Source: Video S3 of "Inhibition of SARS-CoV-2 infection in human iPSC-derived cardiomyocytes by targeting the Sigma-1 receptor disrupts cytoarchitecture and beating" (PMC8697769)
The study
The authors grow human cardiomyocytes derived from induced pluripotent stem cells (hiPSC-CMs) and ask what blocking the Sigma-1 receptor, a chaperone protein, with the antagonist NE-100 does to SARS-CoV-2 infection and to the heart cells themselves.

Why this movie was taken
It is the control without NE-100 at the 48 h time point, one of four representative videos (control and NE-100, each at baseline and 48 h). The caption says "untreated"; the methods describe the control as vehicle (DMSO), so which applies is not certain. No virus is mentioned for these videos. Cells were plated as monolayers in 96-well plates and used around days 30 to 40 of differentiation. It is a single grey-scale transmitted-light view with no fluorescent marker, recorded on an Operetta High-Content Screening System. There are 91 frames; the frame interval, real duration and scale are not given, and no clock or scale bar is visible in the frames supplied.

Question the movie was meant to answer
What contractile activity, if any, does the control monolayer show at 48 h, and how often does it occur?

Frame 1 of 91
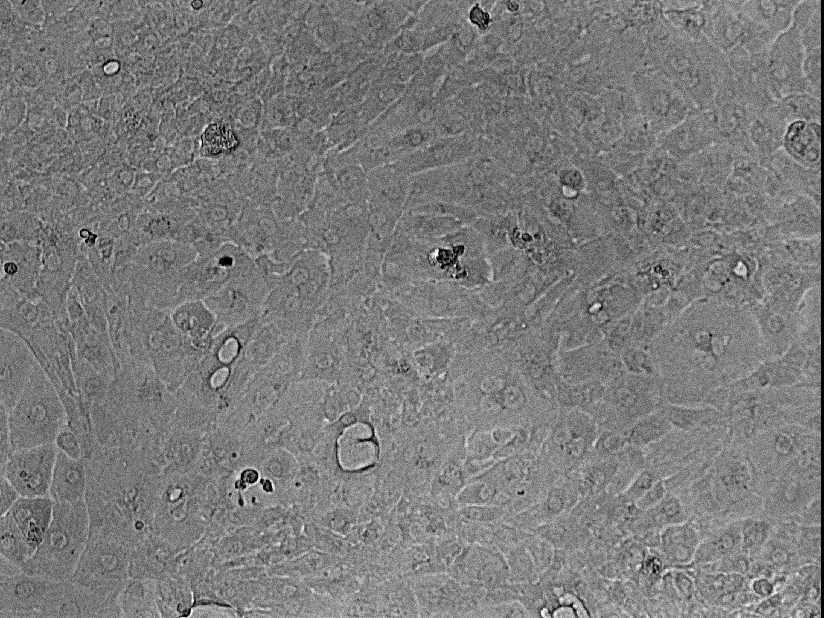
These human cardiomyocytes, made from induced pluripotent stem cells, form a nearly continuous sheet in which flat, spread cells with pale round nuclei meet along thin borders. Some are polygonal and some elongated in loosely parallel bundles; the elongated ones could be aligned myocytes or stromal cells left over from differentiation, which an unlabelled view cannot separate.

In such cultures generally, a few cells depolarise spontaneously, gap junctions carry the action potential to their neighbours, and calcium entering through L-type channels releases more from the sarcoplasmic reticulum. Myosin then pulls on actin until SERCA and the sodium-calcium exchanger clear the calcium and the cells relax. The Sigma-1 receptor sits at ER–mitochondria contacts and modulates calcium handling and ion channels, so blocking it could alter beating. This control well gives the 48 h rhythm without NE-100.

The sheet looks attached and largely intact, with dark granular clumps and rounded bodies that are probably dead cells or debris, and smooth-edged clear compartments that may be vacuoles or fluid pockets. A single frame cannot say whether the cells are contracted or relaxed. Because they are mechanically linked, a beat should show as brief, coordinated displacement of nuclei, borders and these inclusions, followed by recoil.

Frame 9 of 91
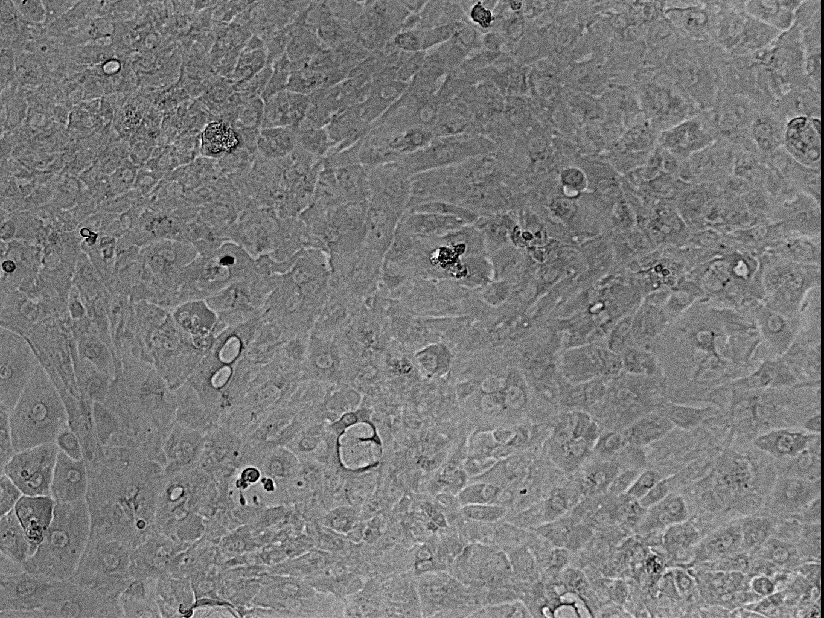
The sheet is beating, and each beat is over quickly. Many cells across the field contract together at frames 5, 7 and 9: they look shorter and thicker, their cytoplasm darker and their borders sharper, as in the spindle cell near the far right edge and the packed cells right of the large clear compartment. All are flat again at frames 6 and 8, so shortening comes and goes in under two frames. At frame 3 only part of the sheet, including the granular cell above the paired clear inclusions, is compact, and frame 1 may hold a similar edge of a beat.

The reversal fits sarcomeres shortening during a calcium transient and then recoiling as calcium is cleared. Activity in separated regions within one frame suggests electrical coupling, though the sampling is too coarse to show where a wave begins. Inclusions shift only slightly, as expected if neighbours pull against one another and the substrate. The large, flat polygonal cells at the lower left shift a little but barely deform, so they may be non-myocytes or weakly contractile; one granular cell among them does narrow and darken.

Beats seen every second frame may mean one beat per two frames or several, because so brief an event can also pass between frames. Without a frame interval, this gives no beats per minute.

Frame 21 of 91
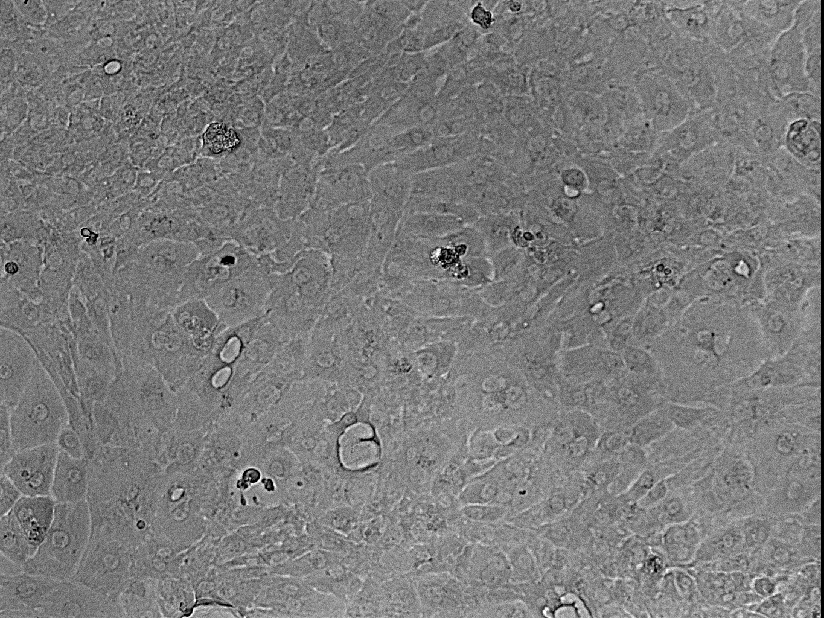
The sheet goes on contracting every second frame, but each frame catches less of the beat until none is caught. The spindle cell near the far right edge is short, thick and dark at frame 11, about half as shortened at 13 and a third at 15, and it is flat at frames 10, 12, 14 and 16. These are separate beats with full relaxation between them, not one slow recovery from frame 9. The creases across the large round cell above the spindle cell return with each beat and fade in step, so the round cell is probably being creased by its own pull or its neighbours'.

At 13 and 15 the granular cell above the paired inclusions is already almost flat while most other cells are still partly shortened. Regions therefore contract or relax at slightly different times within a beat.

From frame 17 to 21 no clear contraction is caught. A real pause is possible, but the odd frames keep a trace of shortening, roughly a tenth of a full beat and absent in the even frames. The sheet therefore probably still beats at close to two frames per cycle, now just out of step with the exposures, so the shrinking beats need not mean weakening force. Between beats, SERCA and the sodium-calcium exchanger would lower calcium and let titin and neighbouring cells restore resting length.

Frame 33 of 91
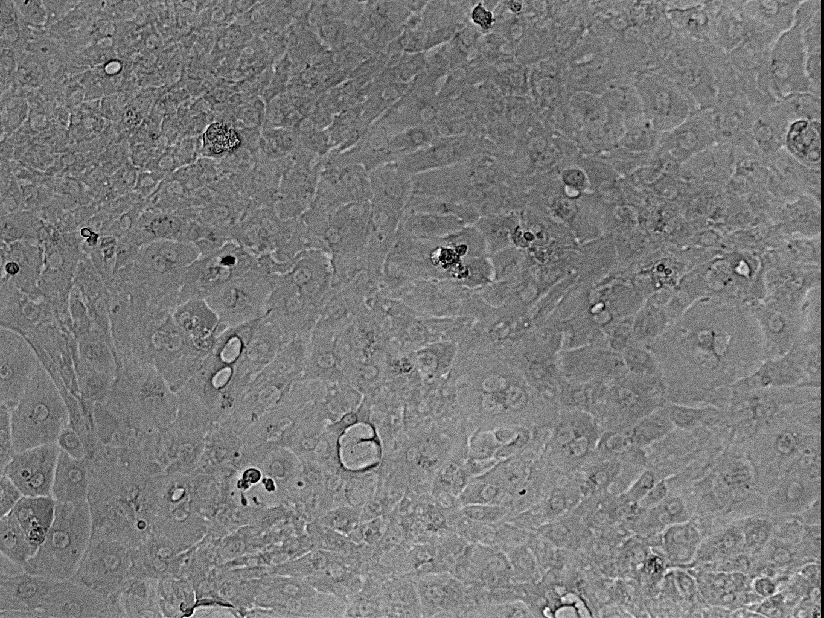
The sheet fires full, coordinated contractions again at frames 25, 28 and 30, with complete rest at 26, 27, 29 and 31. From frame 24 to 25 the cells across the field thicken together within one frame: the spindle cell near the far right edge turns short and dark, the large round cell creases, and the packed and slanted cells sharpen. The amplitude is as large as before the silent stretch, so the sheet did not lose contractile force during it.

At frame 32 only part of the sheet is shortened. The granular cell above the paired inclusions and cells in the centre and upper left are compact, while the spindle cell and the slanted cells at the lower right stay flat. By 33 everything is at rest.

This is the complement of frames 13 and 15, when the granular cell had flattened and the rest had not. Both fit one beat passing through the sheet with a small delay between regions, caught near opposite edges; a beat confined to some cells is the alternative.

Nuclei and borders return to nearly their earlier places, so this is reversible shortening rather than migration or detachment. Contractions now come two or three frames apart, so the cycle is probably near two and a half frames if there is one beat per step.

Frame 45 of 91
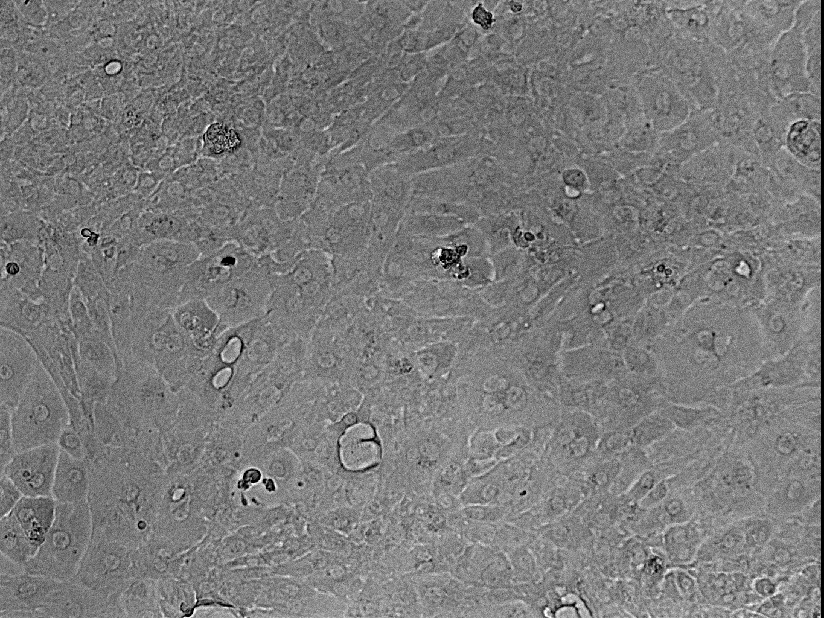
The sheet keeps beating every two to three frames, with contractions at frames 35, 37, 42 and 44 and full rest at 36, 38, 39, 41, 43 and 45. At 35 and 42 nearly every responsive cell is shortened, including the spindle cell near the far right edge and the cells well left of the large clear compartment. At 37 and 44 the granular cell above the paired inclusions is close to fully shortened and the central cell more than half, whereas the spindle cell has reached only about a quarter to two fifths and the slanted cells less. A faint, widespread trace at frame 40 suggests one more beat, mostly missed.

Because the sheet is flat at 36, the compact central cell at 37 belongs to a new beat and is not slow recovery from the one at 35. Within one frame, calcium must therefore rise, drive shortening and fall far enough for the cells to recoil. Whether shortening is faster than relaxation cannot be read at this sampling.

The same cells stand out in each partly sampled beat, so the order of activity across the sheet seems stable. The granular cell and its upper-left neighbours may contract before the lower right, or relax after it. The creases across the round cell return with each full beat, supporting contractile force as their cause.

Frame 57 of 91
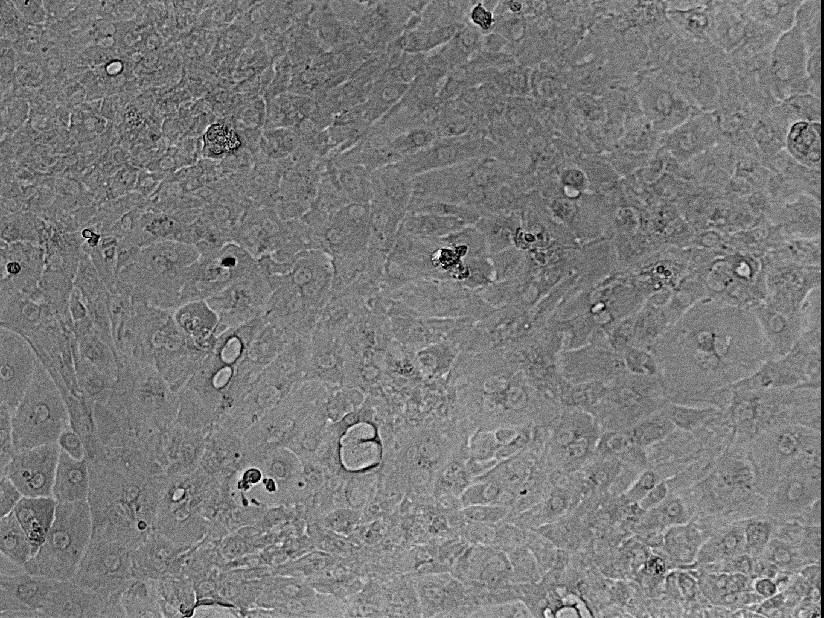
The sheet contracts fully at frames 49 and 52 and partly at 46, 54 and 57, and is essentially relaxed in between. At 49 and 52 the spindle cell near the far right edge becomes short, thick and dark again, radial creases cross the large round cell, and the packed cells below sharpen. The same cells repeating these changes at full size indicates that calcium-driven shortening and elastic recoil still work.

At 46, 54 and 57 the granular cell above the paired inclusions, the small cell beside the round cell and cells in the centre and upper left are compact, while the spindle cell is flat. The repeated pattern argues for a beat caught near one edge more than for a chance local twitch.

Which edge is hinted at by the neighbouring frames. The sheet is fully flat just before each of these partial frames but keeps a slight trace of shortening one frame after 46 and 54, as if the rest of the beat had passed in between. This favours an early start on the left and upper side, with the lower right following, but the trace is small.

From frame 25 to 57, contractions, counting the trace at 40, come two or three frames apart, averaging about two and a half. That is a fairly steady rhythm, not a slow uneven one, if there is one beat per step.

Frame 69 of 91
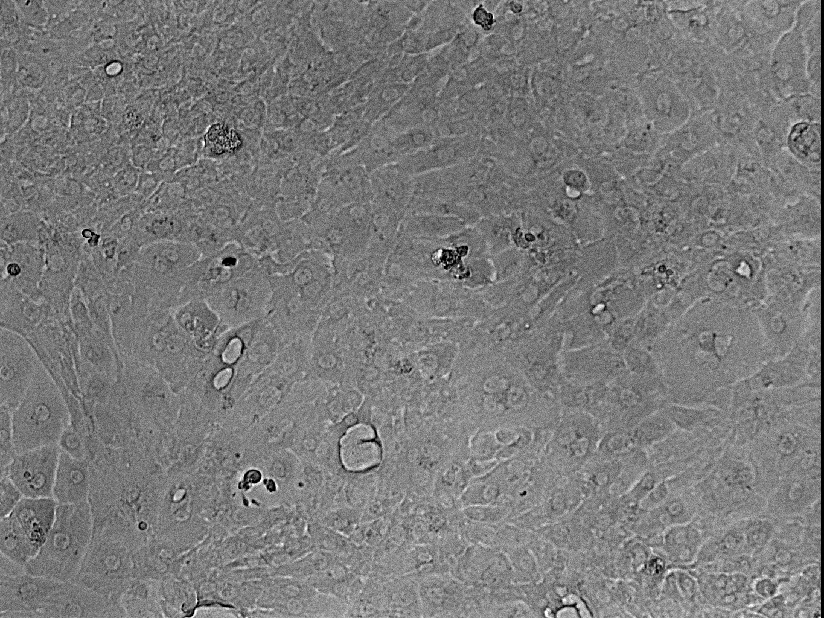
The sheet fires a full contraction at frame 60 and two less complete ones at 63 and 67, relaxing fully after each. At 60 the spindle cell near the far right edge is short and dark, creases cross the large round cell, and the packed and slanted cells are plump. At 63 and 67 the spindle cell is only partly thickened and the round cell's creases are fainter, while the slanted cells at the lower right are strongly shortened. The granular cell above the paired inclusions, compact at 57, has relaxed further than its neighbours at 63 and 67.

Frames 57 and 63 thus show opposite halves of the sheet contracted, with the whole sheet contracted at 60. The simplest reading is one beat repeated with the same spread, sampled at different moments in each cycle. If the left and upper side leads, 57 is an early view and 63 and 67 are late ones.

The lower amplitude at 63 and 67 therefore need not mean weaker beats or incomplete refilling of calcium stores. The small cell beside the round cell shortens in all three, so it shares the common rhythm.

The four frames between 63 and 67 contain no visible contraction at 64, 65 or 66. Either this cycle was longer or a brief beat fell between frames, so irregularity is not established.

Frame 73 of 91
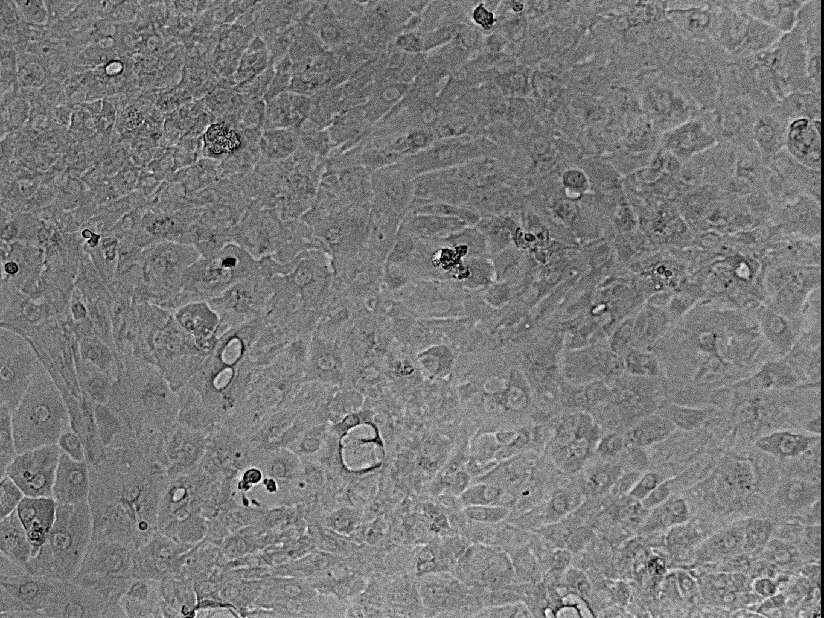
The sheet contracts fully again at frame 73 after looking flat, or nearly so, through frames 69 to 72. The spindle cell near the far right edge goes from nearly flat to short, thick and dark within one frame, while creases spread across the large round cell and the small cell beside it darkens. Such a fast onset fits an action potential triggering calcium release in many cells at once.

Cells along the top and upper right also thicken and gain sharp outlines, and the granular cell among the flat polygonal cells at the lower left narrows, so the beat involves much of the sheet. That granular cell probably contracts or is pulled by its neighbours; this view cannot separate the two.

The quiet before this beat is not complete. At frame 71 many cells carry a faint trace of shortening, strongest in the centre and at the lower right and gone by 72. It resembles the tail of a beat that mostly passed between frames 70 and 71, so consecutive flat frames cannot prove that no beat occurred. Counting it, the cycles since 60 run at roughly two to four frames, longer and less even than the earlier two to three.

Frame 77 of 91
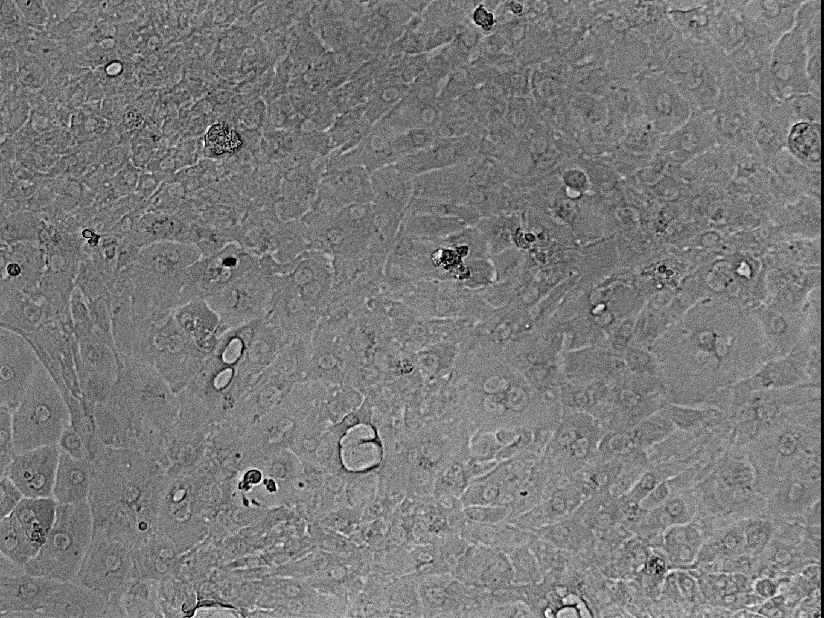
The sheet relaxes from its frame 73 beat within one frame, and part of it shortens again at frame 75. By 74 the spindle cell near the far right edge is flat and the creases across the large round cell are gone, so calcium clearance and elastic recoil take no more than about a frame here.

At 75 the granular cell above the paired clear inclusions is almost fully shortened, and the central cell and the small cell beside the round cell about half. The spindle cell and the slanted cells stay nearly flat and the round cell is little creased. The sheet is essentially at rest by 76 and stays so at 77.

This is the pattern of frames 32, 37, 46, 54 and 57, and it mirrors frames 63 and 67, when the granular cell was the less shortened one. Since full beats recruit all these cells, the partial frames are better explained by one beat caught near its edge than by conduction failing in the lower right. True partial activation is not excluded, because a single frame per beat cannot show whether the spindle cell shortened a moment later.

The granular lower-left cell is broad and pale at 74 and stays nearly so at 75, so it groups with the spindle cell in timing.

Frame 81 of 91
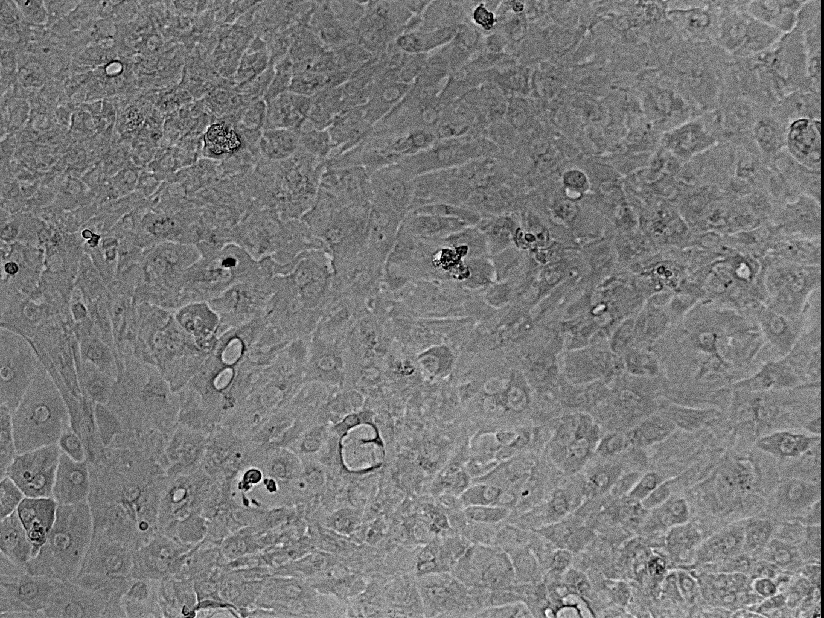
The sheet fires another full contraction at frame 81. Within one frame the spindle cell near the far right edge turns short and dark, creases spread across the large round cell, and the central cell, the granular cell above the paired inclusions and cells along the top all thicken. The granular lower-left cell narrows too. Such abrupt, widespread recruitment again fits one action potential releasing calcium throughout a coupled network.

A beat probably also passed between frames 78 and 79. At 78 only the lower-left margin shows slight movement of the kind seen in earlier partial frames, with a hint in the granular cell. At 79 a faint trace of shortening is spread over almost the whole sheet, including the small cell beside the round cell, and it is gone by 80. A start caught on one side and a tail caught everywhere is what a brief beat falling between two frames would leave. A small local calcium release would not be expected to leave a trace over the whole sheet.

If so, the sheet again contracts at intervals of about two to four frames, and the eight frames between the full beats at 73 and 81 are not a long pause. The signs at 78 and 79 are weak, so this beat is inferred, not seen.

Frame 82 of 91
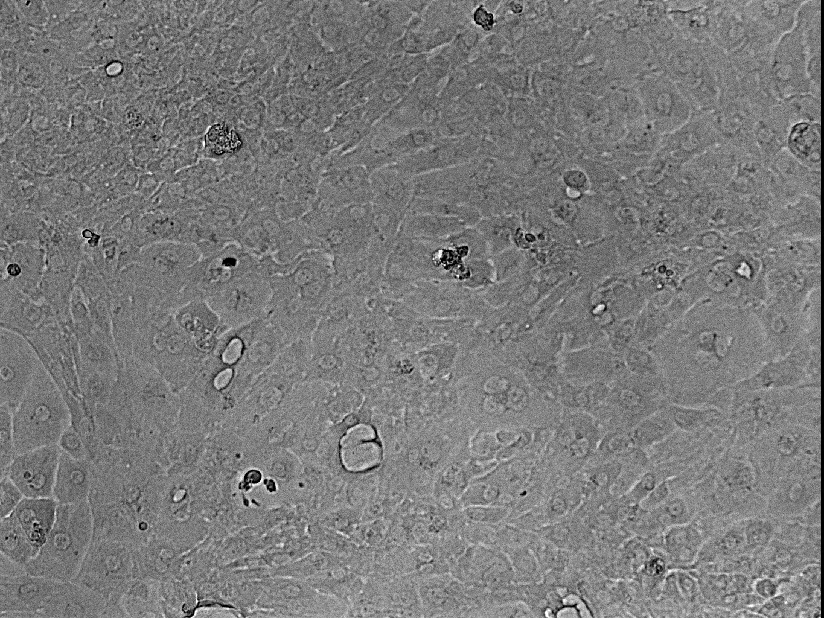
The sheet has relaxed from the beat at frame 81, and recovery takes a single frame or less, as it did after frame 73. Calcium has probably fallen far enough for most cross-bridges to detach, letting elastic recoil re-spread the cells. The spindle cell near the far right edge thins until little but its granule-ringed nucleus shows, and the large round cell loses its creases and regains a smooth, broad outline. The granular lower-left cell widens and pales with them.

The spindle cell's nucleus and the nearby inclusions hardly move during this recoil. Its two ends therefore probably shorten toward, and re-extend from, a fairly fixed middle, with neighbours and substrate balancing the pull, so there is little net displacement of the sheet.

The central cell and the granular cell above the paired inclusions are back to their resting shape as well; the outline that the central cell keeps is the one it has at rest. With frames 80 and 82 both flat around a full contraction at 81, the whole visible cycle of shortening and recoil fits within two frame intervals. At this sampling, cells that relax slightly early or late cannot be told apart after a full beat.

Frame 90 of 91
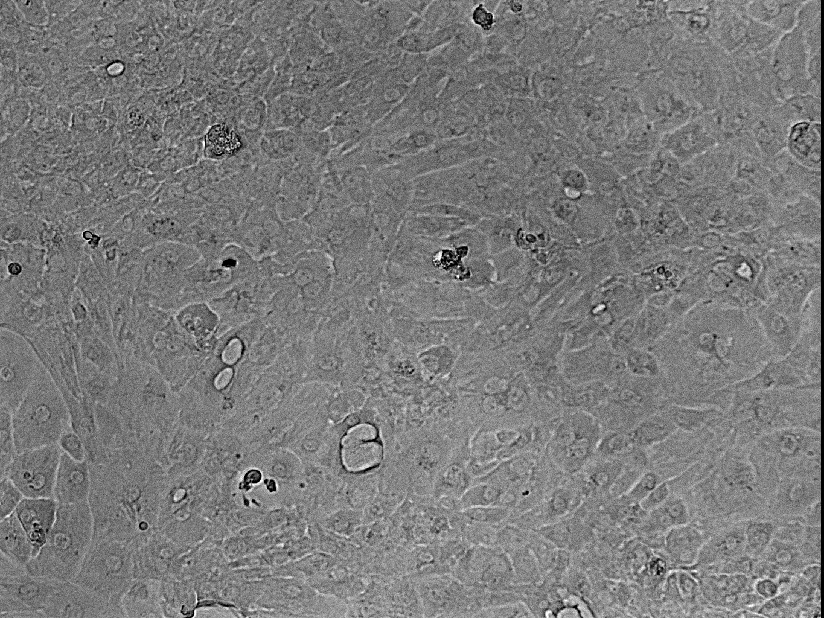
The sheet fires another full contraction at frame 85, relaxes by frame 86 and is contracting again at frame 90. At 85 the spindle cell near the far right edge shortens and creases return across the large round cell, as strongly as in earlier beats, followed by prompt recoil. Contractile strength is therefore kept to the end of the movie.

The interval in between is not fully quiet. At frame 88 a weak trace of shortening appears in most cells, strongest in the centre and gone by 89, which suggests a beat caught only at its edge.

At frame 90 the granular cell above the paired inclusions is almost fully compact, and the central cell and the small cell beside the round cell are more than half shortened, while the spindle cell is nearly flat. This is the same partial pattern as at frame 75, and the sheet was flat at 89. It fits a beat just under way in the cells that may lead the sheet. Frame 91 repeats frame 90, so the rest of this beat is not shown and failed conduction cannot be excluded.

The control sheet thus shows at least 28 separate contractions, 20 of them widespread and 8 partial, with a flat frame between each and the next. Fainter traces suggest a few more. That is a minimum count, and without a frame interval it gives no rate.

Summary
This sheet of human cardiomyocytes behaves as a coupled, spontaneously beating tissue. In such cells generally, an action potential passes through gap junctions, calcium entry triggers store release, and myosin shortens the sarcomeres; SERCA and the sodium-calcium exchanger then clear the calcium. The movie shows only the mechanical result.

Widespread contractions appear at frames 5, 7, 9, 11, 13, 15, 25, 28, 30, 35, 42, 44, 49, 52, 60, 63, 67, 73, 81 and 85. In the fullest, the far-right spindle cell shortens, the large round cell creases and many separate cells thicken together. Each is flanked by relaxed frames, so visible shortening and recoil fit within two frame intervals.

Partial contractions appear at 3, 32, 37, 46, 54, 57, 75 and 90, with the granular cell above the paired inclusions compact and the spindle cell flat or much less shortened. At 13, 15, 63 and 67 that granular cell is instead the more relaxed one. Cells return close to their earlier positions, and full beats keep their size to the end.

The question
Yes, the control monolayer beats spontaneously at 48 h, in repeated, reversible contractions shared by much of the field. Frames 9, 49, 60, 73, 81 and 85 show this best, with 74, 82 and 86 showing relaxation.

At least 28 separate contractions are visible in 90 distinct frames (frame 91 repeats 90), plus faint traces of others at 40, 71, 79 and 88. They come every two frames up to frame 15, every two to three from 25 to 60 (about two and a half on average), and roughly every two to four later if the faint traces count as beats. The gap from 15 to 25 probably holds beats that fell between exposures. No frame interval is given, and more than one beat per step cannot be excluded, so this is a minimum count and not a rate in beats per minute. This movie alone cannot show the effect of NE-100 or time; that needs the companion videos and replicate wells.

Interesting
First, regions are shortened at different moments of a beat. The granular cell and the centre and upper left are sometimes compact without the lower right, and sometimes relax before it. This fits a repeated spread across the sheet, probably starting on the left or upper side, since slight shortening remains just after some of the partial frames but not just before them. The regional difference is fairly certain, the direction is not. Fast calcium or voltage imaging with motion tracking would settle it. In other hiPSC-CM monolayers on rigid surfaces, contraction onset and duration also vary between neighbouring areas (PMC9299844), so mechanics may add to any conduction delay.

Second, the apparent pauses and weak beats are largely explained by slow sampling. Beats fade over frames 11 to 15, leave only a trace, then return at full size at 25, as expected when a near-regular rhythm drifts past the exposures. The control's baseline video shows similar fading and silent stretches between beats three frames apart. Some true unevenness after frame 60 is possible. High-speed or multielectrode recording, with and without pacing, would test it.

Third, large flat cells at the lower left shift with the beats but barely deform, beside a granular cell that narrows. They may be non-myocytes or weakly contractile myocytes, and could load or interrupt conduction. The difference is moderately certain, identity is unknown. Troponin T, vimentin and connexin-43 staining of the same field, matched to a strain map, would help.

